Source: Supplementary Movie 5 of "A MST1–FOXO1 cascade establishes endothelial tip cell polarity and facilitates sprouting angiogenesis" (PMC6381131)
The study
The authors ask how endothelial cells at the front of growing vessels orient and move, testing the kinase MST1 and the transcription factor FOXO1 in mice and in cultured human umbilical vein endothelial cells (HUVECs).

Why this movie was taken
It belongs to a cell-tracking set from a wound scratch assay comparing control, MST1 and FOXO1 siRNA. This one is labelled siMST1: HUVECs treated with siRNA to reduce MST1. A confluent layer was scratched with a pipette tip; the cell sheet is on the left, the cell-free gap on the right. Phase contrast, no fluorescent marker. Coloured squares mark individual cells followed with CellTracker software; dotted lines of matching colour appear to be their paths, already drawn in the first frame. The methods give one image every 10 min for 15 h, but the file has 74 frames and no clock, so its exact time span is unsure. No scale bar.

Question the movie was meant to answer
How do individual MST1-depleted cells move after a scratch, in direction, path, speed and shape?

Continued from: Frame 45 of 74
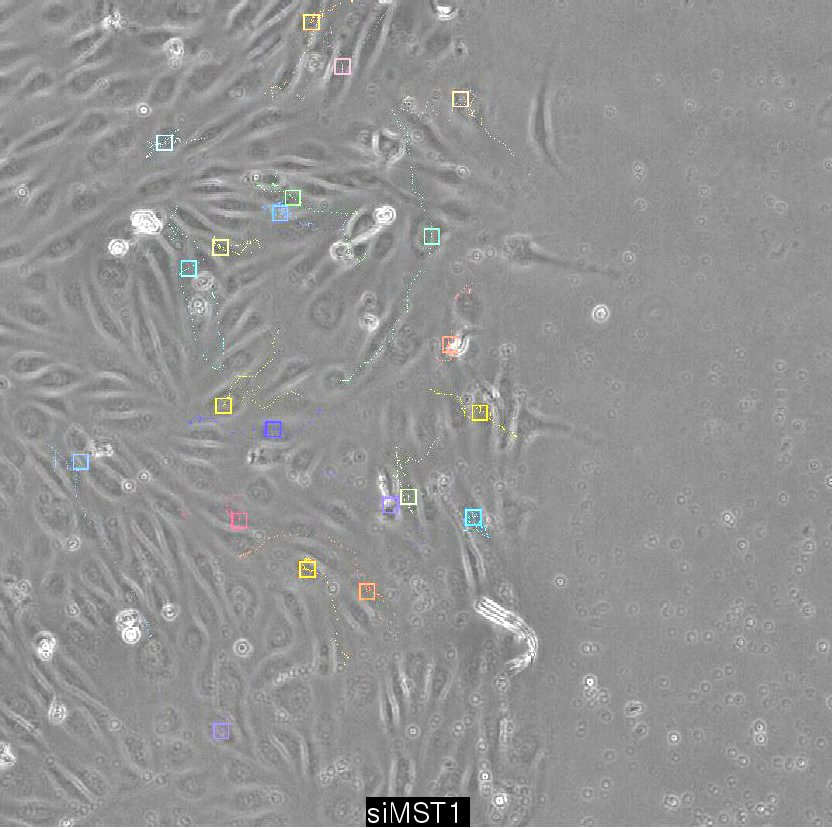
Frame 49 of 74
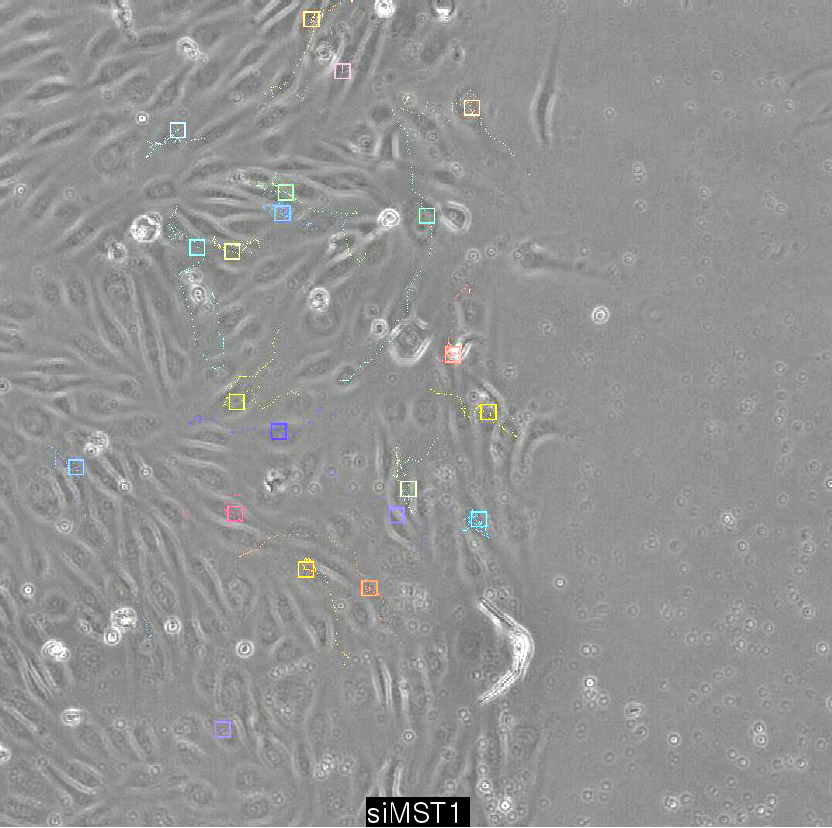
The MST1-depleted cells now share a modest gapward lean, but the advances stay small. Several followers step gapward, and the upper tracked front cell reverses its retreat, while a middle one moves slightly outward. The fast cell just behind the edge still runs parallel to the wound, and another cell retreats. At the middle of the edge, the long process seen earlier shortens without drawing its body forward. The upper leader-like cell stays a thin spindle, still creeping along the wound. Repeated changes of heading probably reflect unstable front-rear polarity, though the control is needed.

The layer also proliferates. The elongated cell between the two strand-linked round bodies shortens into a bright-edged oval, then appears as two joined halves that flatten within about two frames, most likely a division; one round body meanwhile shifts away and takes no part. Just behind the edge, a flat cell pulls in its borders over several frames and becomes a rounded, bright-edged body in place, which fits mitotic rounding. Close to it, another attached cell has also contracted into a bright oval. Cells near a wound can thus leave the migrating pool to divide. The bright-edged tracked follower looks flat again, so it did not divide.

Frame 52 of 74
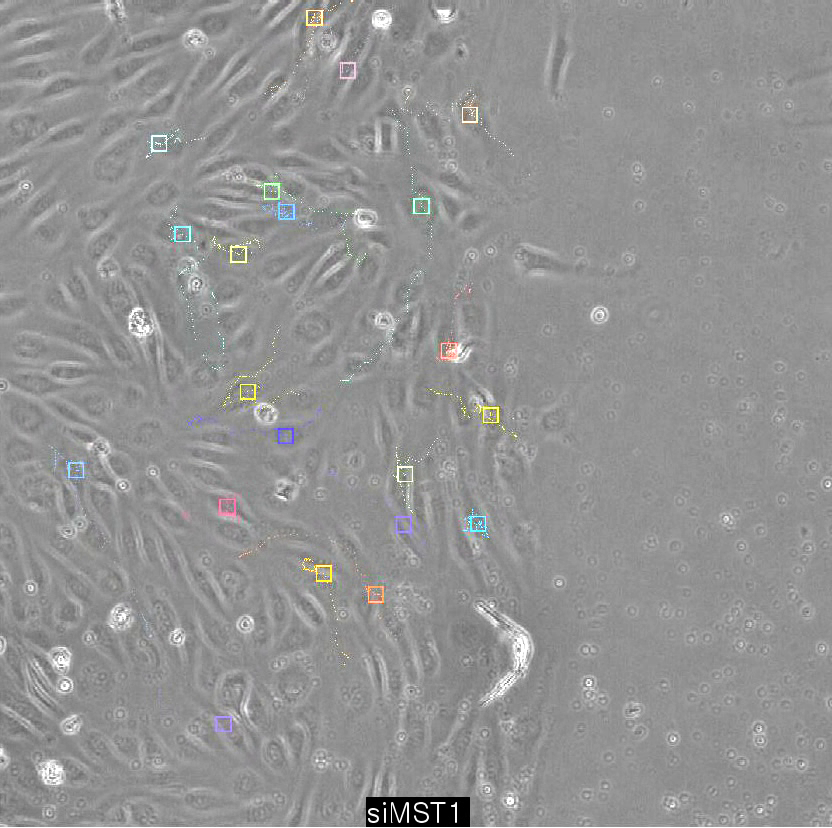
The MST1-depleted cells lose the gapward lean they had just gained: lower followers keep stepping toward the wound, while three upper ones retreat. In the aligned band, one cell backs away as its neighbour edges gapward, so adjacent cells still hold opposite headings. Two tracked cells just behind the edge separate along the wound axis, and the tracked front cells barely advance.

The upper leader-like spindle migrates about half a cell length, its rear retracting as its body follows, mostly along the wound; heading is its limit. Its neighbour still extends a long process with little body movement, so traction may limit that cell. At the middle of the edge, the cell whose process had shortened now shifts its body out of the sheet into the gap, so it did gain traction. MST1 loss could affect each, pending the control.

Just behind the edge, the contracted oval cell splits into two touching, equal bodies that flatten within about a frame: a division. Nearby, the larger rounded cell narrows into a cleft-like shape, then flattens within about two frames. Its slow rounding in place makes cytokinesis and re-spreading the likeliest reading, though the halves are less distinct.

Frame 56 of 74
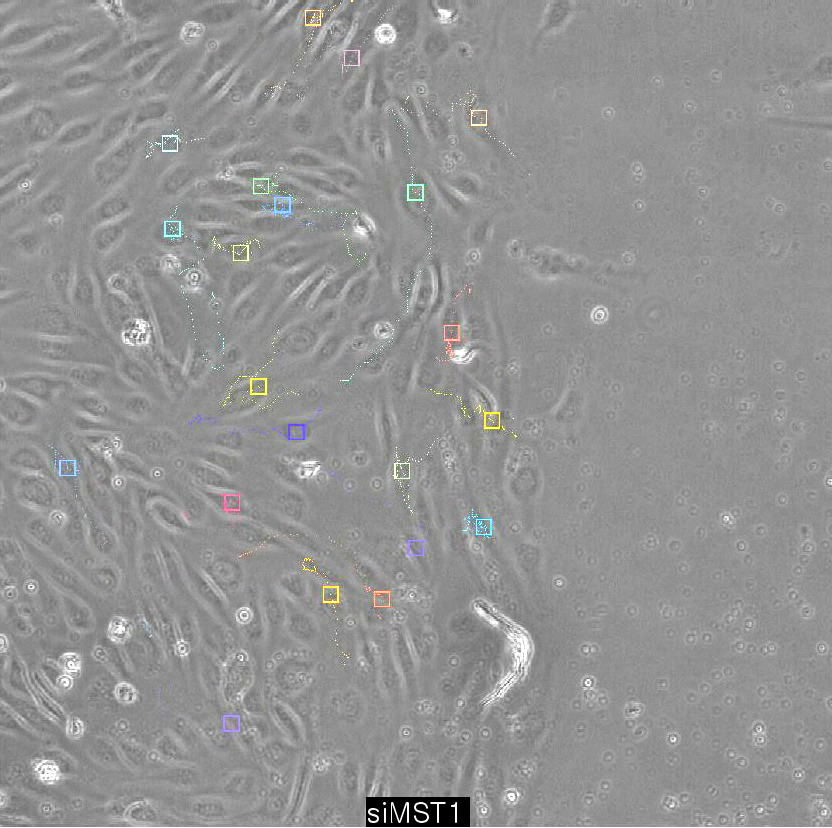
The MST1-depleted cells still move mostly along the wound or in opposing streams, so speed does not become sheet advance. Two of the fastest followed cells, in the lower rows, run largely parallel to the edge, while a middle front cell slides along it the opposite way. The upper tracked front cell steps slightly outward and several followers lean gapward, but others retreat. In the aligned band both neighbours now back away, so their earlier opposite headings were temporary too.

The upper leader-like spindle keeps migrating along the wound and is leaving the field, supporting heading as its limit. Its neighbour differs: the body now seems to lie farther along its gapward process, so my view that traction limits this cell may be wrong, though it also blurs out of focus. Holding a direction, perhaps through front-rear polarity, seems the weaker step; the control must show whether MST1 loss causes it.

A round body drifts over the layer and a lobed one changes shape as it shifts; these are probably loose or dying cells, with no daughters visible.

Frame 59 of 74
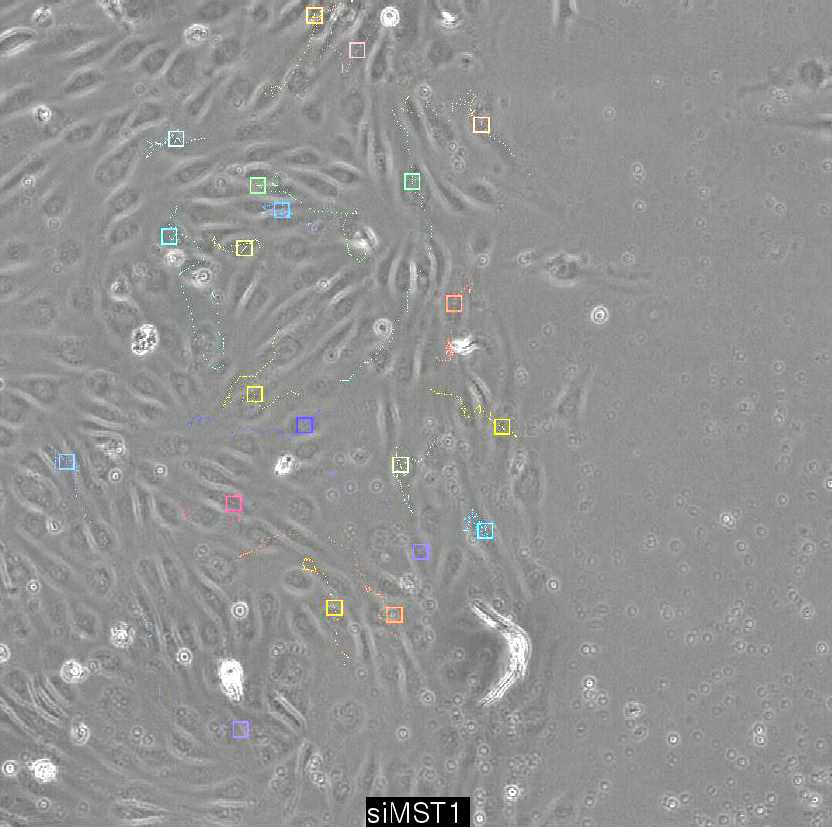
The MST1-depleted cells still move capably but not together, and a few front cells now push into the gap on their own. A tracked cell in the middle of the edge moves fast along the wound, while its neighbour steps gapward. Several lower followers also lean toward the gap, but most combine this with movement parallel to the wound, and others retreat. Each cell probably still sets its own polarity; the control is needed to link this to MST1 loss.

The untracked front cell with the long gapward process now has a compact body shifted along it, strengthening the view that traction is not its main limit. The cell that left the middle of the edge lies in the gap ahead of the tracked cells and looks broader and more angular, though sharper focus contributes; its process points mainly along the wound. A cell with processes also becomes clear across the gap, perhaps from the opposite side.

Deep in the layer, a flat, bumpy-edged cell is replaced within one frame by a bright, contracted body with a ragged end. Blebbing and detachment seem likelier than mitotic rounding, and no daughters appear.

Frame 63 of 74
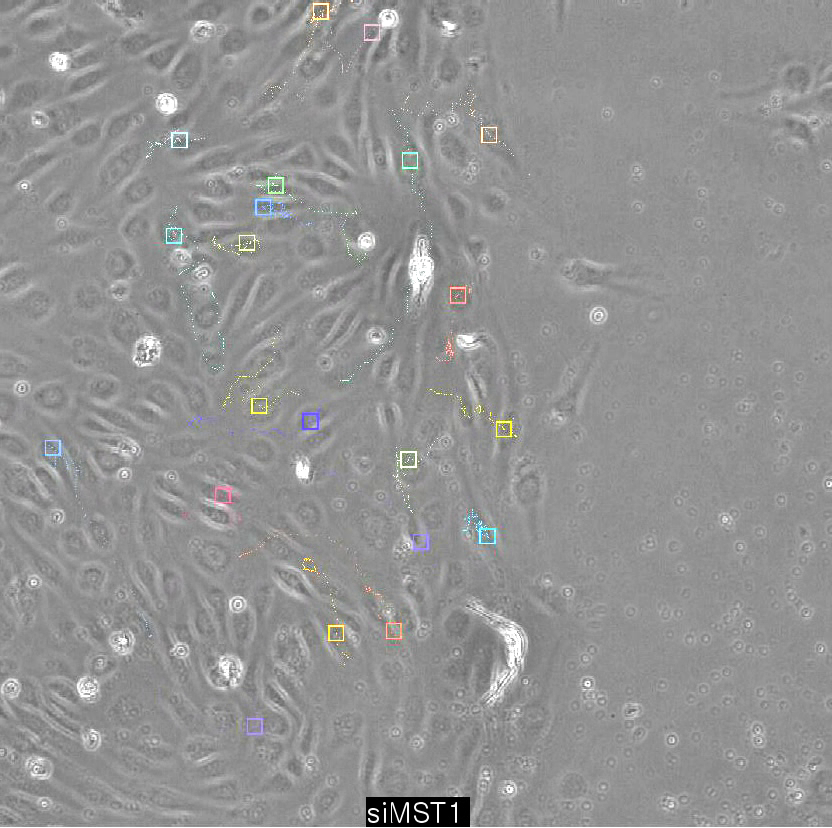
A single cell now migrates steadily into the gap while the MST1-depleted sheet behind it still shuffles along the wound. The front cell with the long process shifts about a third of its body length gapward, becomes teardrop-shaped and keeps its process ahead. This strengthens the view that traction is not its limit. The angular cell, also outside the sheet, remains nearly in place with its process extending obliquely, so leaving the sheet does not by itself make a cell advance. Cells across the gap also show more body and process, probably arriving from the opposite edge.

In the aligned band, two tracked neighbours slide past each other, one gapward and one away, so their junctions do not enforce a shared heading. The fastest followers run parallel to the wound, some in opposite directions. One middle front cell does the same, travelling quickly along the edge, while the other barely moves. MST1 loss might weaken shared polarity, but the control is needed.

Just behind the edge, a flat spindle cell turns bright and lumpy within one frame, while staying elongated. Abrupt contraction with blebbing seems likelier than mitotic rounding, though an overlying loose cell is possible.

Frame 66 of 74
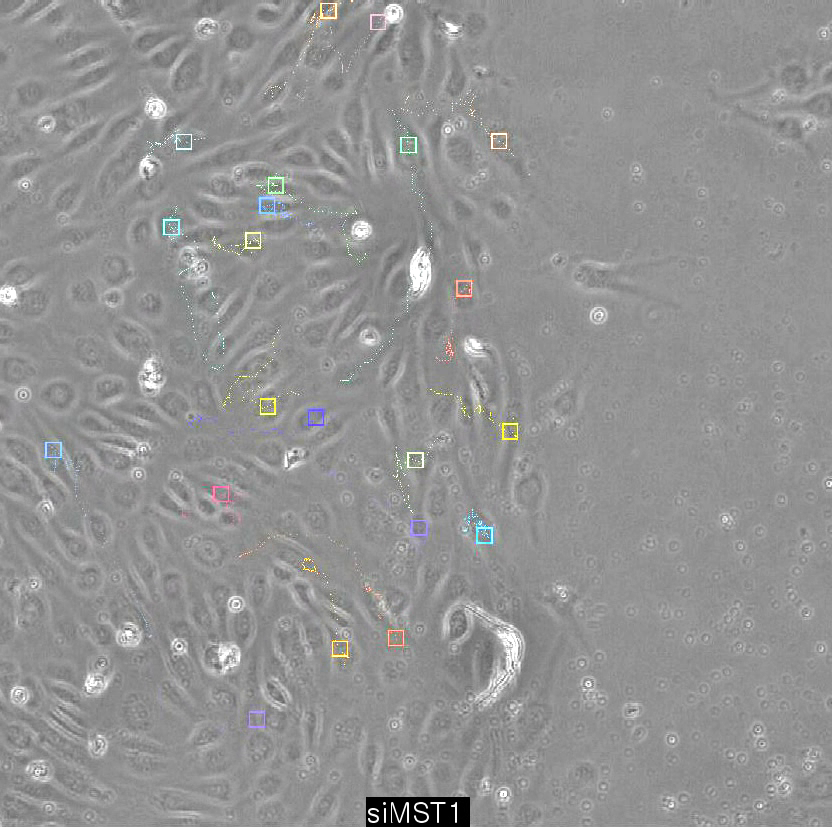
The MST1-depleted sheet now leans more evenly toward the gap, but each cell gains only a small distance. The upper tracked front cell and two in the middle of the edge step outward, and many followers also drift gapward. Even in the aligned band, cells no longer clearly part ways: one edges gapward while its neighbour stays put. The fastest tracked cells still run parallel to the wound, and the lowest tracked front cell slips slightly back. The wound cue is therefore still read, but it probably is not held long enough to become sustained advance. Earlier leans faded, and only the control can show whether MST1 loss matters.

The single invading cell keeps moving with its processes ahead, so at least one cell sustains polarity. Its angular neighbour barely shifts.

Just behind the edge, the bright, lumpy cell stays in place and draws in its tapered ends, becoming a compact oval. An overlying drifting cell now looks less likely; contraction before detachment or death, or late mitotic rounding, remains possible, with no daughters visible.

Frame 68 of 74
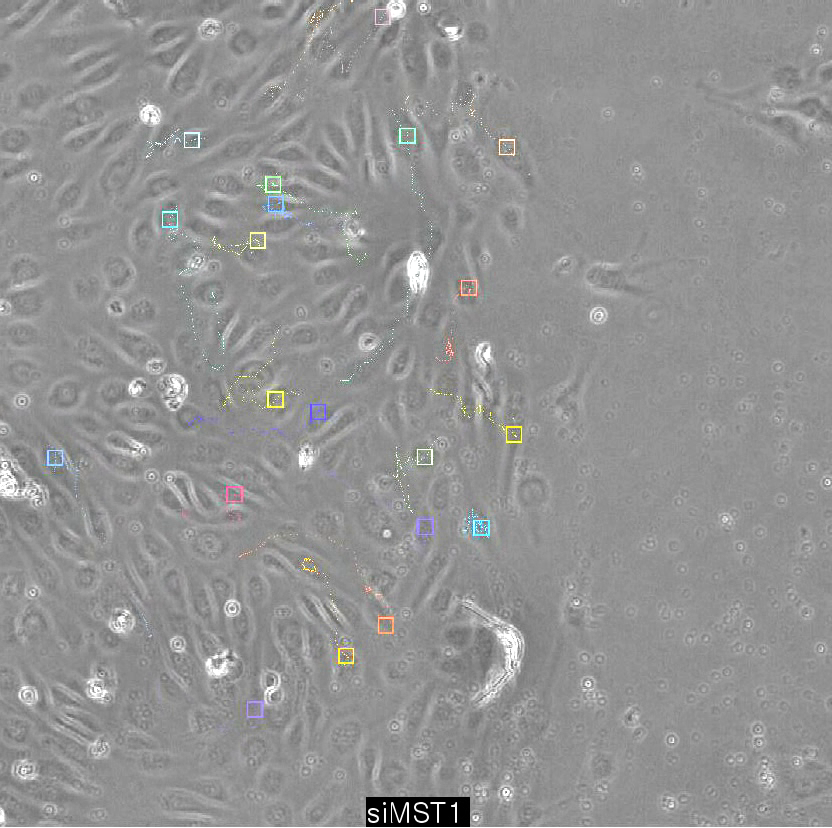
The MST1-depleted sheet holds its gapward lean longer than before, so the wound cue is still acting, yet the gain is still small. The upper tracked front cell and two middle ones step outward again. Many followers move the same way, fastest a cell deep in the lower rows, so direction is now shared across several rows. Exceptions remain: the lowest tracked front cell slips back, and one previously fast follower reverses along its own path, away from the gap. Polarity probably still flips cell by cell, though the control must show whether this is abnormal.

The leading invader creeps on, its body moving along its process, while its angular neighbour stays put with its process still out.

The compact oval cell behind the edge stays contracted without daughters. Deeper, an attached spindle cell that had been shortening into a smooth, bright-edged oval becomes a small figure-eight within one frame. The gradual rounding in place, two even lobes and clean outline fit early cytokinesis better than blebbing, so this cell is probably dividing.

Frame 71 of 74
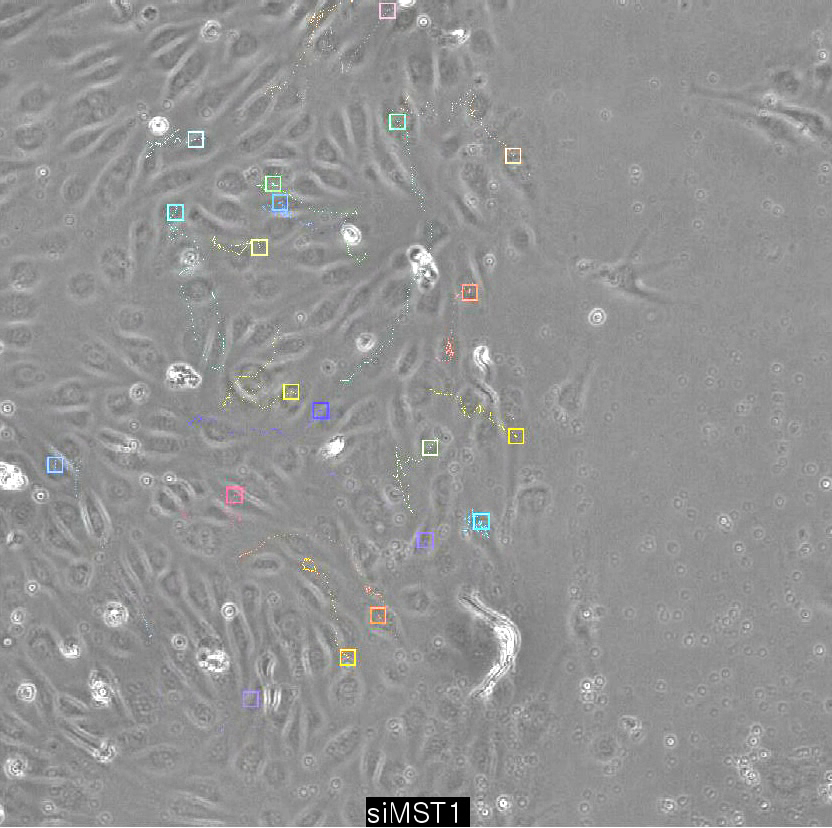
The gapward lean of the MST1-depleted sheet weakens again. The upper tracked front cell still steps outward and one follower moves quickly toward the wound, but the other tracked front cells advance little or only shift along the edge. Two fast cells just behind run along the wound in opposite directions, and the lower follower that reversed keeps retreating. The shared heading was therefore temporary, probably because polarity is not stably coupled between cells; the control must show whether MST1 loss causes this.

The leading invader advances farther and changes from teardrop to branched, with processes on several sides. It may be re-sampling direction, while its angular neighbour stays put.

Deep in the layer, the figure-eight cell becomes two small, elongated bodies, one beyond the other, that flatten in place: a completed division. The contracted cell near the edge takes the opposite course. Its bright mass turns lumpy and pushes out rounded lobes of unequal size without re-spreading, which favours blebbing, and perhaps death, over a late division.

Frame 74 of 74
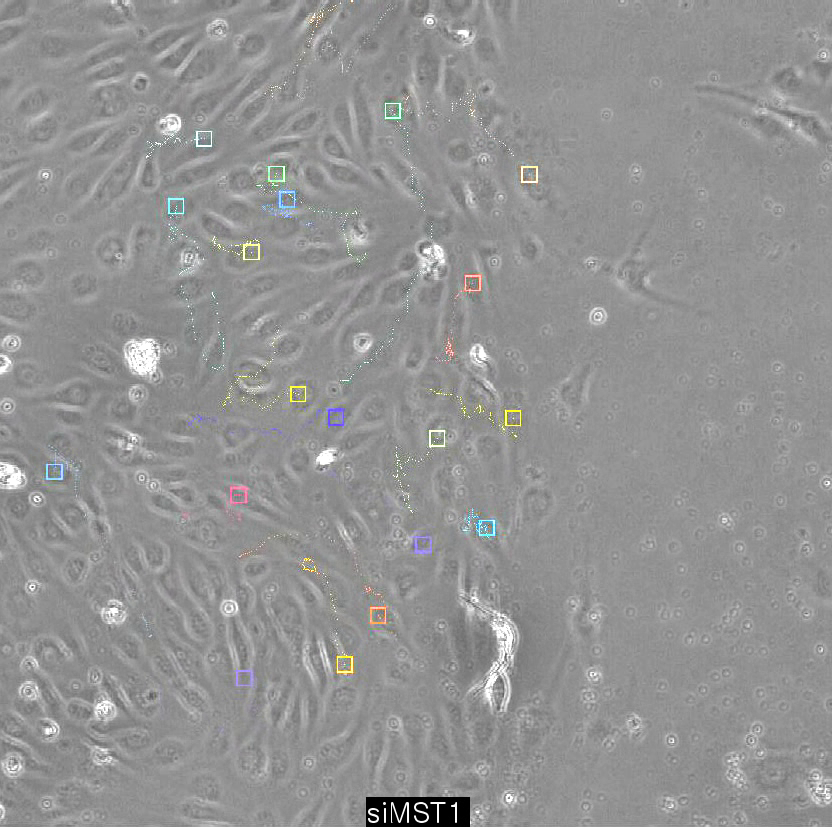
The MST1-depleted cells end the movie still motile but without a common heading, and the wound remains open. The upper tracked front cell again steps into the gap, but obliquely along the edge. One middle front cell runs along the edge and slips slightly back, while the lowest edges gapward. Just behind, one follower moves quickly toward the wound, whereas the lower cell that had reversed now stops, and another rows-deep cell backs away while travelling along the wound. Bent and doubled-back paths fit intact motility with polarity that is not held or shared, though only the control can assign this to MST1 loss.

The leading invader stays branched and creeps forward, so extra processes have not stopped it. Its angular neighbour barely shifts.

The lobed cell behind the edge breaks further into rounded blebs around a shrinking bright core and never re-spreads or yields daughters, favouring death. The two daughters deep in the layer lose their bright edges and merge into their neighbours, as re-spreading cells do. Elsewhere in the deep rows, another attached, elongated cell is split by a bright septum into two touching bodies that flatten in place within two frames, most likely a second division. The depleted layer thus keeps dividing while its front hardly advances.

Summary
HUVECs form a junction-linked monolayer in which a free edge normally gives cells a front-rear axis, and junctions pass direction backward. The movie spans the full 15 h: its 74 frames are drawn from 91 images of the same field, about 12 min apart on average. In frame 1, the MST1-depleted layer lies in differently oriented local streams, with many edge cells parallel to the wound. By frame 27, followers travel along these streams, some gapward and some backward, while front cells advance little. From about frame 27 an upper edge cell holds a process into the gap, and a neighbouring spindle migrates along the wound, leaving the field by about frame 59. A second edge cell shifts out of the sheet near frame 52 and then stalls. The process-bearing cell breaks away and travels about two body lengths from frame 45 to 74. Shared gapward leans appear near frames 49 and 66-68, then fade. Several attached cells divide. By frame 74, the front has gained roughly one cell length and the wound remains open. Motility is intact; stable, shared polarity is probably the weak step.

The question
The movie describes MST1-depleted cells, and the study's control movies give the comparison. Comparing frames 1 and 74, 14 of 19 followed cells still visible end clearly nearer the gap, one shows almost no net gain and four end farther away: the wound cue is read. Paths are uneven. One follower runs nearly straight gapward, another makes the longest trip mainly parallel to the wound, and several double back. In the tracked control, with the same number of frames, the two cells nearest the front that could be followed throughout run almost straight into the gap (net distance 0.8-1.0 of path length), against 0.2-0.65 for the four MST1-depleted front cells. Total path lengths overlap, so persistence and gapward heading differ more than motility. Deep control cells also wander or retreat, so disorder there is not special to the knockdown. In the wider control field the wound closes by 15 h, while the MST1-depleted one stays about two-thirds open. This supports a role for MST1 in directed advance, but each condition is one field, many control tracks end early, and starting alignment differs: control cells mostly point at the gap already. Shapes range from spindle to branched, and elongation does not predict heading. Absolute speed cannot be given without a scale bar.

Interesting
First, two cells leave the sheet, yet only one keeps migrating, and it gains more ground than any tracked front cell (frames 45-74). Release from neighbours is therefore not sufficient for persistent migration. Confidence is high for the motion, low for the cause. Mosaic knockdown, with VE-cadherin and Golgi labels, could test whether polarity precedes detachment.

Second, adjacent cells slide in opposite directions within one aligned band (frames 42-63). Junctions may transmit force without imposing polarity, or local alignment may permit movement both ways. Confidence in the sliding is high. Traction and junction-tension imaging, beside control and FOXO1-depleted sheets, could distinguish these.

Third, the layer divides while it fails to close. Attached cells round into ovals, split in two and flatten in place (frames 6-8, 28-31, 48-51, 66-71 and 71-74, probably two others at 46-52), some just behind the edge. A different cell contracts abruptly and breaks into blebs without daughters (frames 63-74), which suggests death; since MST1 promotes apoptosis in other cells, its frequency against control would be worth measuring. Confidence is high for most divisions, moderate for death. A nuclear reporter with a caspase-3 sensor would resolve it.

